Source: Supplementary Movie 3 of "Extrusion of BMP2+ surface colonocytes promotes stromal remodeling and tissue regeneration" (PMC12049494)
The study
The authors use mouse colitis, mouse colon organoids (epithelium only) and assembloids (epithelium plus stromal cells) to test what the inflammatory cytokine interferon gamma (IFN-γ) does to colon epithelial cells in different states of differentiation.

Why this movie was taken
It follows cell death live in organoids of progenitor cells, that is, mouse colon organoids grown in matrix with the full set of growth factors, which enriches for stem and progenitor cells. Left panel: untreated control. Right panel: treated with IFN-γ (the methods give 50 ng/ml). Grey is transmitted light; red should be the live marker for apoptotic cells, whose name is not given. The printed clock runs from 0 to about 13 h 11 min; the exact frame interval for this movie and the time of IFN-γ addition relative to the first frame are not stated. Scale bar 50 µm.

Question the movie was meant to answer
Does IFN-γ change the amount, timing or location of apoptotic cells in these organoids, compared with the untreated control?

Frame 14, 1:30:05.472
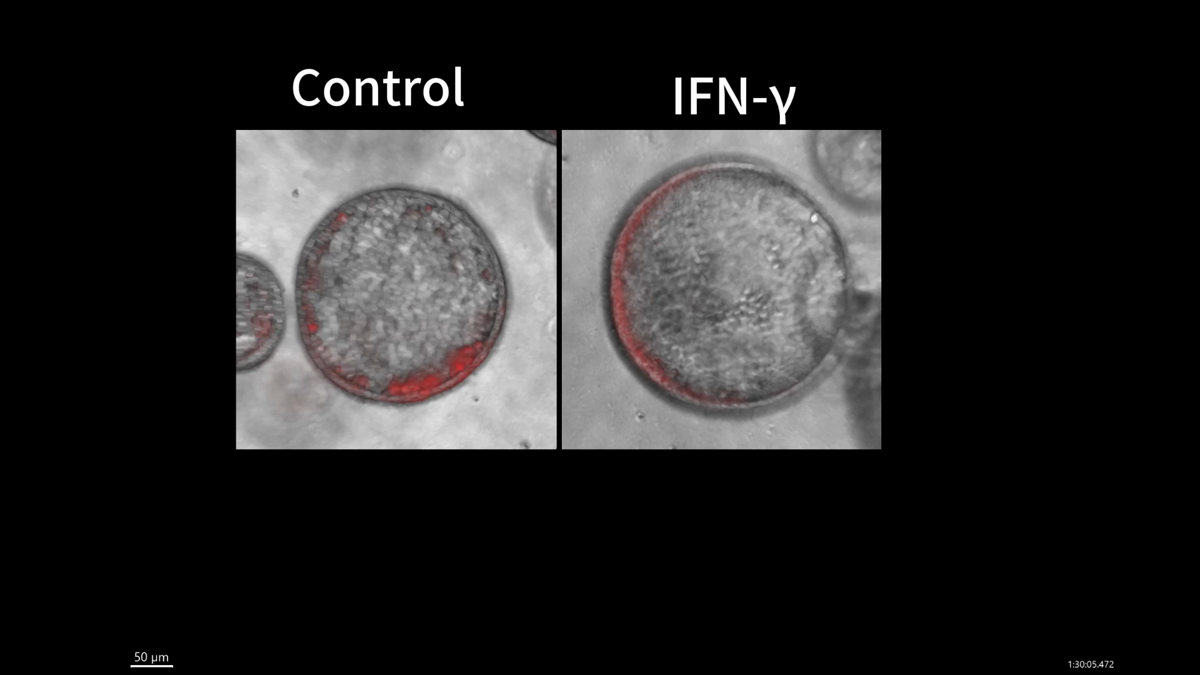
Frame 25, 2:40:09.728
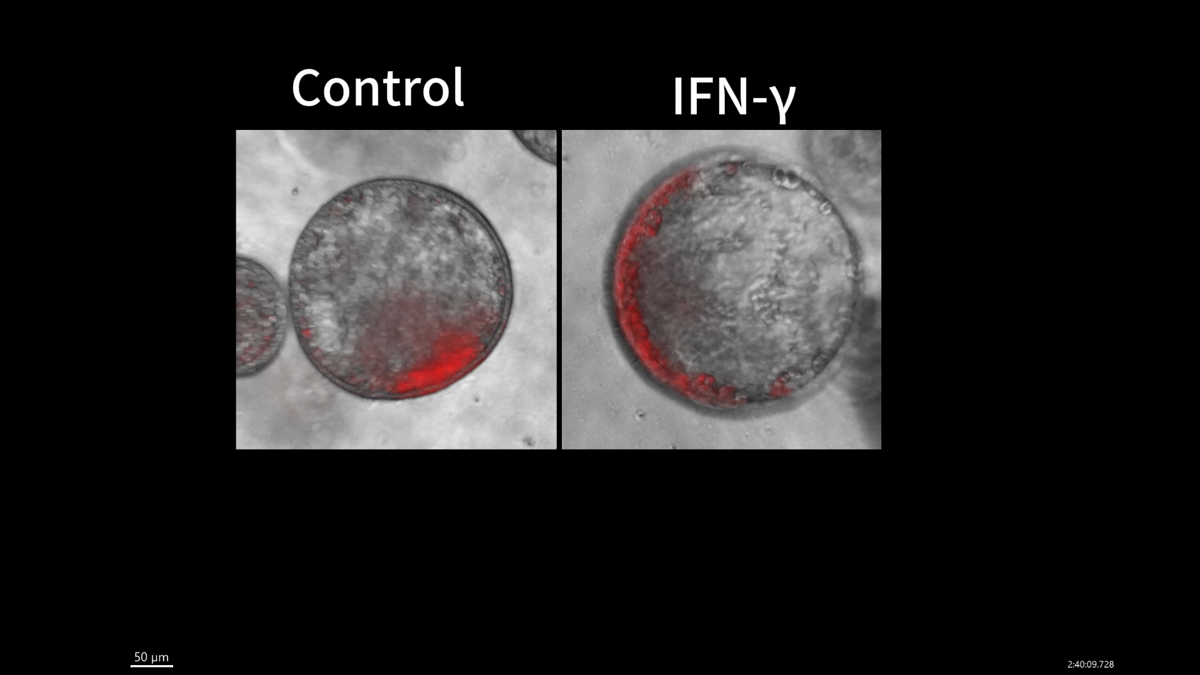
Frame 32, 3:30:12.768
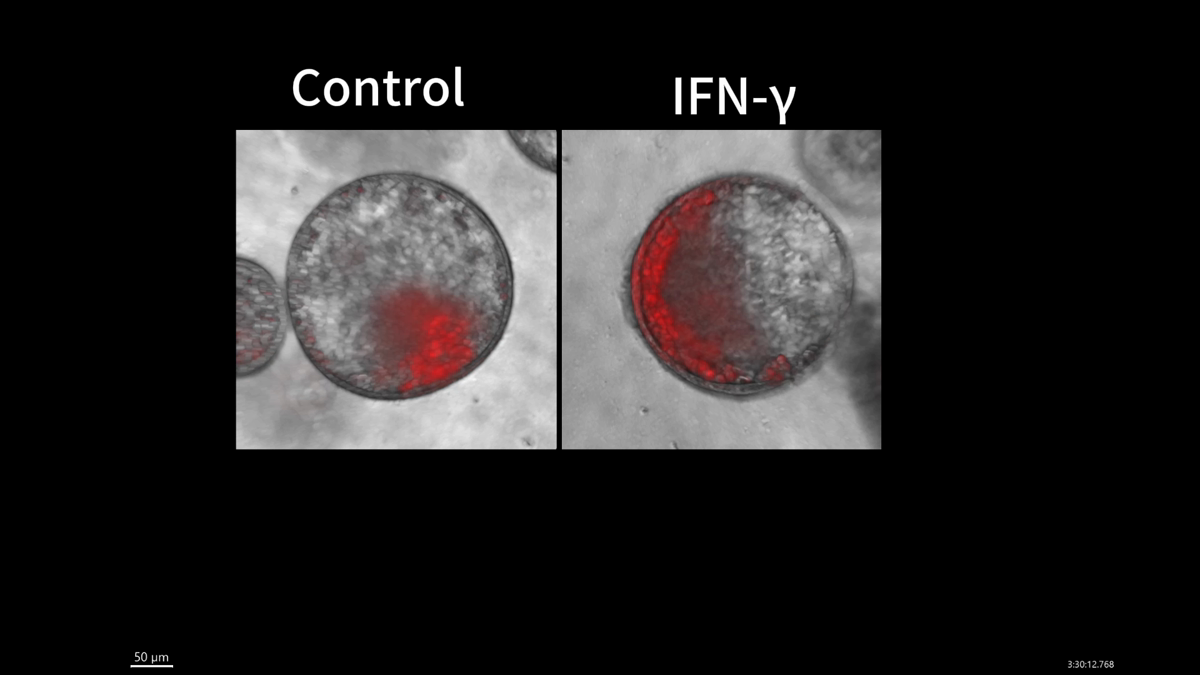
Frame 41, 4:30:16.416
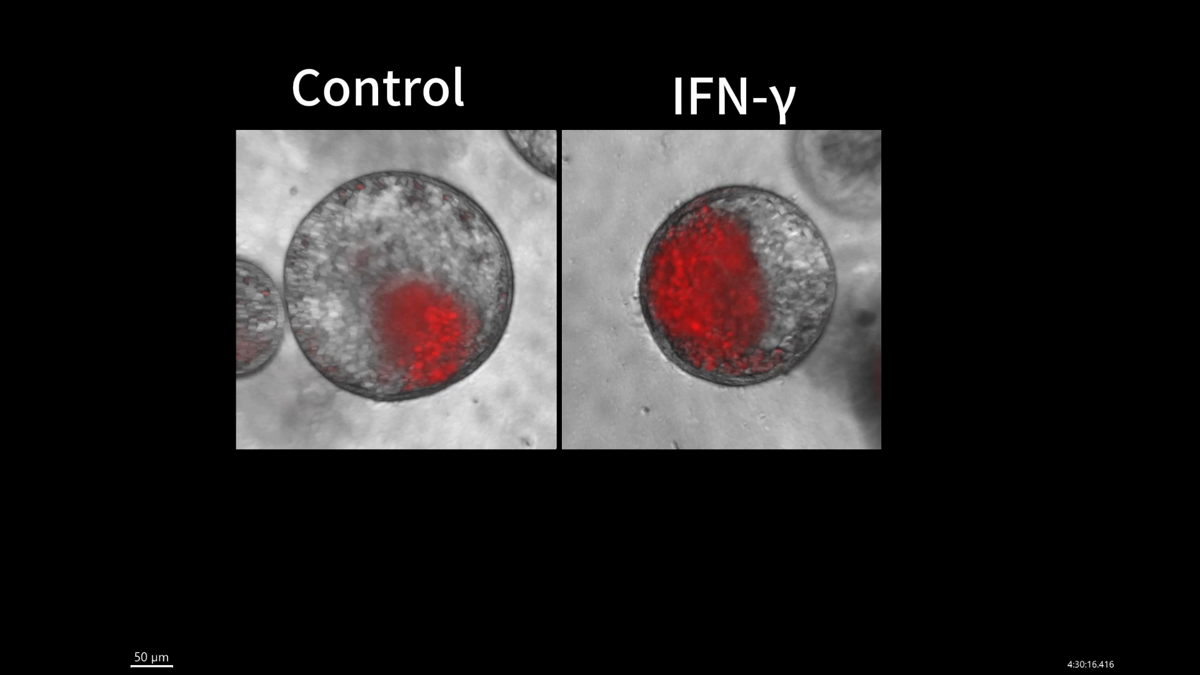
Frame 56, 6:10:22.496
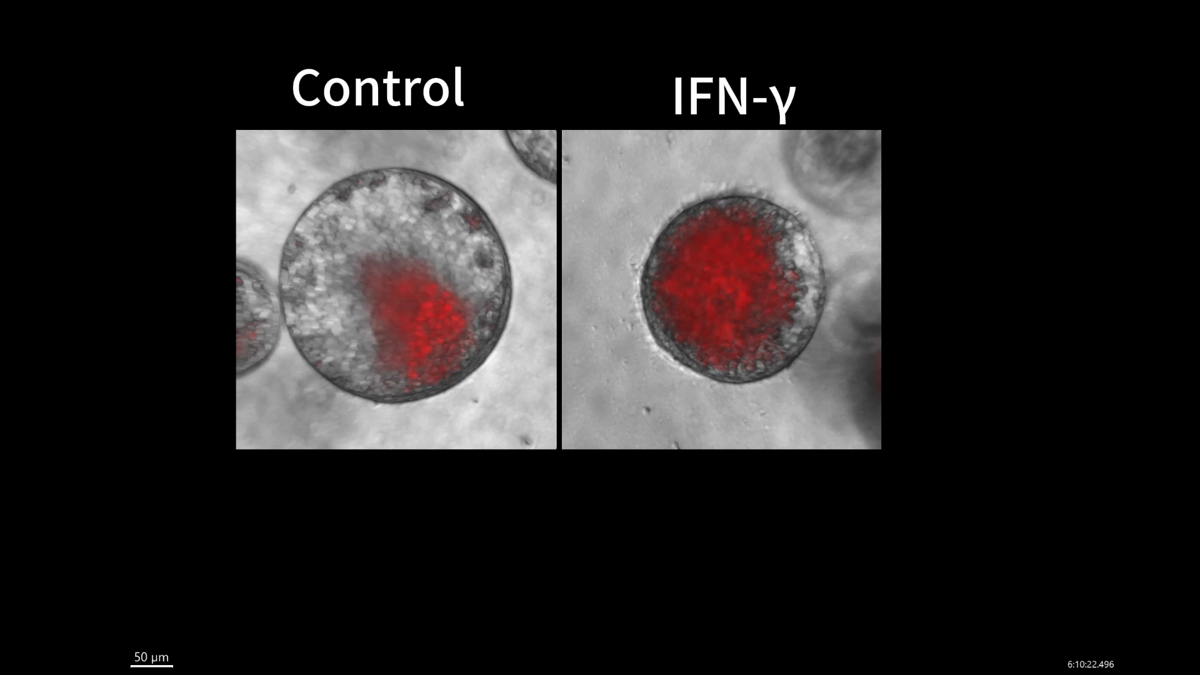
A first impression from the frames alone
A transmitted-light dark zone spreads ahead of the marker with a clean, chord-like edge: possibly a death front crossing the cyst cap rather than debris entering the lumen. Seen: a grey shadow appears beside the smooth marked arc by about frames 11–21, when there is little marker there. It spreads inward, and by frames 31–34 it ends in a fairly straight edge about halfway across the profile. Marker then fills the same zone (frames 34–44) before the front advances further. Established: a circular front spreading over a sphere projects as a chord or shallow arc, and rounding cells scatter light. Inference: part of the marked mass that the notes read as inward shedding could be the upper or lower wall dying in a continuous wave, with optical change preceding marker by tens of minutes. The two readings differ greatly in how much epithelium dies and whether death is relayed between neighbours. Shed material settling inside the cyst, or defocus, could look similar.

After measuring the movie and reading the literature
Shadow precedes death dye; travelling wave not shown
In one interferon-treated organoid and one untreated organoid, a patch turned dark before the death dye appeared there; once the patch had a sharp edge in the treated one, that edge held its distance from the wall while the organoid shrank, which fits dead cells collecting inside better than a spreading wave, though this was not tested in depth.

The test that would decide between dying wall and luminal debris, a z-stack with a membrane label, cannot be run on this movie. There is one cyst per condition.

The shadow is real and precedes the marker in 2 of 2 cysts. In the IFN-γ cyst the marked half dims from 0.78 of the other half at frame 1 to 0.66 at frame 20 and 0.28 at frame 40, while marker there is nearly nil until frame 20. The lead is about 90 minutes at 10% of maximum and 20 at half maximum; in the control 44 and 24 minutes, without collapse. So the order is not specific to IFN-γ. Its cause is untested: it may be optical, since transmitted light sums the height of the cyst and red is clipped and depends on focus or projection, or a true early change in dying cells.

A straight edge exists only from about frame 31. In 7 of 7 sampled frames to frame 46 the line fit places it 120-131 pixels from the marked wall, while the radius falls from 122 to 97 pixels. In that window it appears to advance mainly because the cyst shrinks around it.

Some measurements go the other way. A second edge measure jumps at frames 30-31, attributes only about half of the movement in frames 32-40 to shrinkage, and drifts out to 150 pixels by frame 50. Poor early line fits would allow an advance of some 35 pixels in frames 25-31. The rim arc widens at a fixed threshold, though not steadily at half maximum. A short early spread is therefore not excluded.

Location favours the lumen, by inference. Rounded marked cells bulge inward at frames 23-28, and an unmarked outline then lies outside the red. The unmarked rim widens later, in the control too, but its early values depend on a blurred outline. Rim marker falls as the zone fills, yet total marker rises from 73 to 131 in frames 29-40, so redistribution alone is not enough. In the paper's Fig. 3c, another organoid at 48 h, a caspase-positive mass lies inside a continuous E-cadherin wall.

The paper reports and quantifies luminal shedding at 0 and 13 h; I found no mention of the shadow, its timing or its edge. Neither other movie shows such an edge (0 of 2). A sweeping extrusion cascade is known in mutant fly embryos.

My reading for this cyst: shed cells packed by deflation, about 65%; in-place death of a fixed sector's caps, 18%; a relayed wave, 10%; optics alone, 7%.

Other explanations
A. The upper or lower cap of the same sector dies roughly together in place, then sheds: about 18%. For: rim arc and edge are near one cap of about half the sphere at frames 14-34 (predicted 159-198°, observed 174-206° at fixed threshold); total marker nearly doubles as the zone fills. Against: a thin unmarked outline later encloses the mass. No z data, so not separable from the best explanation.
B. Relayed travelling wave (the reader's idea): about 10%. For: darkening leads marker; possible 35 px advance in frames 25-31; fixed-threshold arc widens while brightness rises; edge moves again after frame 40 in a check. Against: line-fit edge stationary relative to the wall in 7 of 7 frames 31-46; half-maximum arc shows no steady widening; lag also in the control. The early phase is not excluded.
C. Focus, shading or display effect alone: about 7%. For: 0.78 shading at frame 1, focus changes near frames 29-34, clipped red. Against: strong darkening co-located with marker, on different sides in the two panels.
D. Real optical change of dying cells before dye activation: possible contributor in both cysts, not separable here. Phototoxicity as a cause of one-sided death is untested.

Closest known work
Nearest opened: PMC12049494 itself (IFN-γ-driven luminal shedding in the same movie); left over is only the order shadow-then-marker and the edge geometry, in one treated and one control cyst. PMC12920202 (opened): cytokine mix incl. IFN-γ gives luminal debris and caspase-3 cells in mouse small-intestinal organoids; swelling, no front described in passages read. PMC11994596 (opened): IFN-γ-induced programmed death in human enteroids; no live geometry in passages read. PMC10108703 (opened): EGFR-mutant fly embryo with a sweeping cascade of apical extrusions; the closest real wave, other tissue and cause. PMC11567556 (opened): phototoxicity in enteroids; no sectoral death in passages read. PMC9079111 (abstract only): extruded dead cells in organoid lumen.

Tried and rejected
First control circle fit failed, redone in a check. Edge fits before frame 31 are unreliable, whichever way they point. Fixed-threshold arc is inflated by brightness, so half-maximum width is given beside it. Marker axis drifts after about frame 56, so late rows of a check are unused. Scale bar not reliably measured; distances in pixels. My earlier statements that the edge was constant over frames 4-40 apart from two frames, and that the a check advance was largely shrinkage, were too strong and are corrected. Literature searches found no such organoid front in titles or abstracts.

